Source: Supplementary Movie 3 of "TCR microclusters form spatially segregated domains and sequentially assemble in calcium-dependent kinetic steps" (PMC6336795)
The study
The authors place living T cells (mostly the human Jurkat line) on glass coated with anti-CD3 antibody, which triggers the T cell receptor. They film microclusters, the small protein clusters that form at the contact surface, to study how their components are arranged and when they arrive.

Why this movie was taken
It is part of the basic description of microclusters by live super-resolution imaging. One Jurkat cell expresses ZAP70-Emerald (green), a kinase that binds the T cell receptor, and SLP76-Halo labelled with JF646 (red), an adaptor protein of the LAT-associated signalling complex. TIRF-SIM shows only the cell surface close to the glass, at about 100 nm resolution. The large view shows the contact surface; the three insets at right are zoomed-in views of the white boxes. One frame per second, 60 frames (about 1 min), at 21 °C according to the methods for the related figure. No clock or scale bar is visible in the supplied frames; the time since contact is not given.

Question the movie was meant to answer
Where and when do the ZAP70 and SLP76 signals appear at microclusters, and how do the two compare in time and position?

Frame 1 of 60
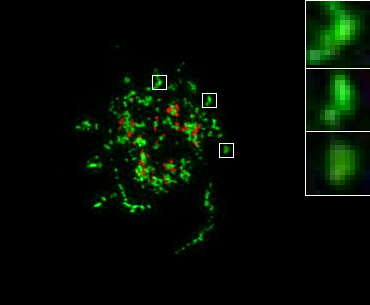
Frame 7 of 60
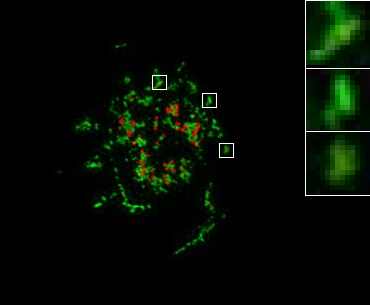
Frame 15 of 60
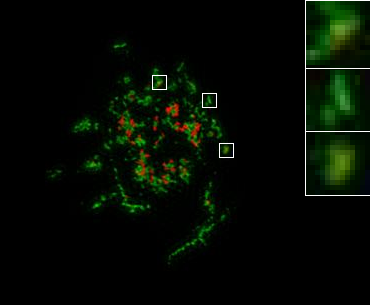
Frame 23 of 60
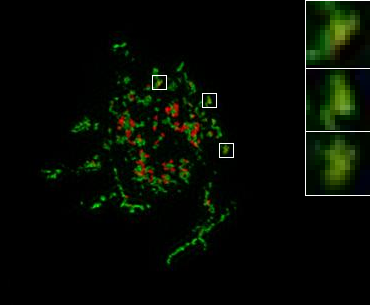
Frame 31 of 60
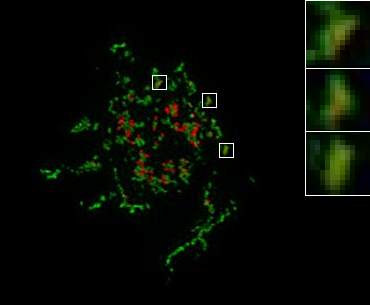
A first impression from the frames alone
A ZAP70 patch present from the first frame shows no clear SLP76 for the whole minute, so youth alone does not explain SLP76-poor clusters. Seen: this patch is strong at frame 1 and still ZAP70-dominated at frame 60, whereas the boxed edge clusters, also present at frame 1, gain SLP76 within about 5-23 frames. A neighbouring patch on the same flank does acquire some SLP76 from about frames 31-39. Inference: some engaged-receptor sites may be stalled, through low LAT, strong local phosphatase activity, low ZAP70 activity, or separation from the main contact. The earlier summary stressed the much younger outermost patch; this older one is the stronger case. Weak SLP76 below the display threshold remains possible.

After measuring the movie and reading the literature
Some receptor clusters miss their adaptor for a minute
In one activated T cell, the patch singled out slowly gains a little of the adaptor SLP76, but 3 of 17 outlying ZAP70 clusters present from the first frame show almost none all minute, for a reason the movie cannot tell.

First what is missing: no longer film, raw channels or LAT, phospho-LAT or phosphatase marker exist here, so no cause can be tested, and the LAT movie does not repeat the finding (0 of 22 persistent clusters lacked LAT, though over only 30 s).

When a T cell meets anti-CD3 on glass, ZAP70 gathers at engaged receptors and SLP76 joins beside it after a lag. The first reader saw a left-hand ZAP70 patch that seemed to lack SLP76 all minute, and argued that youth alone cannot explain SLP76-poor clusters.

Compression makes bright green leak equally into red and blue; red minus blue removes this, though it recovers only part of a known injected red signal. So measured, the named patch is SLP76-poor, not SLP76-free: its ratio to ZAP70 climbs to 0.06, against 0.24 in the patch below and 0.66-0.94 in the boxes, and two spots inside it switch on from frames 13 and 38. Only one box is a clean control, since two already carry SLP76 in the first ten frames.

Among 17 outlying clusters chosen without regard to outcome, 6 end below a ratio of 0.05; leaving out one late-formed patch and two tiny central objects, 3 of 17 remain: a doublet beside the named patch, a cluster near (116,173) and the lower left patch. The doublet is flat throughout; the lower patch gains a trace at the end and could hide about 10-20% of green.

Is it youth? Bleach-corrected ZAP70 still rises at these three while boxes 1 and 2 are near flat, and the paper's lags scatter widely and lengthen in later clusters. Against that, ZAP70 growth does not predict SLP76 across the 17 (rho -0.14), and a simple lag model struggles with a flat doublet. Distance from SLP76 does not matter either; cluster area does (rho 0.71), which may be biology or detection. I put age and lag at 50%, failed or weak assembly at 30%, hidden signal at 15%.

The paper describes the delay, and its reviewer reply says peripheral clusters formed without SLP76 and later gained it. Figs 1, 2, 3, 6 and Supplementary Figs 1 and 5 show no long-negative clusters as such. The kind is known: fixed-cell PALM found over half of peripheral ZAP70 and SLP76 clusters isolated, and single-receptor imaging found that most events trigger no LAT condensate. What is new is only live persistence at three sites in one cell.

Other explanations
(1) 30%: some sites fail to build, or build only a weak, SLP76 domain within a minute. For: the doublet stays flat while the middle patch on the same flank fills; growth does not explain the ratio, cluster area does; prior work finds isolated clusters and unproductive sites. Against: no longer film, no repeat, area may be a detection effect. Low LAT, phosphatase and weak ZAP70 are untested. Separation from the main contact is disfavoured: no relation to distance from starting SLP76 (rho -0.03), and the detached middle patch fills.
(2) 15%: compression hides weak SLP76, most in small objects. For: only part of injected red is recovered, and the lower patch could hold about 10-20% of green. Against: neighbours read 0.24-0.9, and the doublet reads below even a 5% injection.
(3) 5%: SLP76 left before filming (detachment occurs), or weak TIRF contact; ZAP70 still loading and sharp ZAP70 speak against both.

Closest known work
Nearest: PMC3160965 (opened). Fixed-cell PALM, Jurkat-derived cells on immobilised anti-CD3, cell periphery: isolated fraction of all ZAP70 and SLP76 clusters 0.59 rising to 0.71, with marginal phosphotyrosine. Same proteins and phenomenon; differs in pooling both proteins and having no time history.
PMC9718779 (opened): each pMHC:TCR event makes a LAT condensate or fails; maximum probability about 0.25, mean delay about 23 s. Same per-site success or failure, live; differs in single ligands on bilayers, primary mouse cells, LAT.
PMC6336795 (source, opened): lag and spread only.
PMC12071625, PMC4355629: search hits only, not opened.
Left as new: live persistence for 60 s at 3 named sites in one cell.

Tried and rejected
Raw red: rejected, matches blue leakage. 'Upper patch never gains SLP76': rejected. 'Frame 1 presence means equal age': unsafe. First census (15 of 44 below 3 per px) included central spillover; replaced by the 17-object census. My first lean on age was weakened: growth did not predict SLP76. Distance as cause: no relation. Area does correlate, but detection could cause it. Movie 2 first count without local background discarded; the corrected count does not repeat the finding. Sigmoid fits at or beyond the film's end or bounds not used.

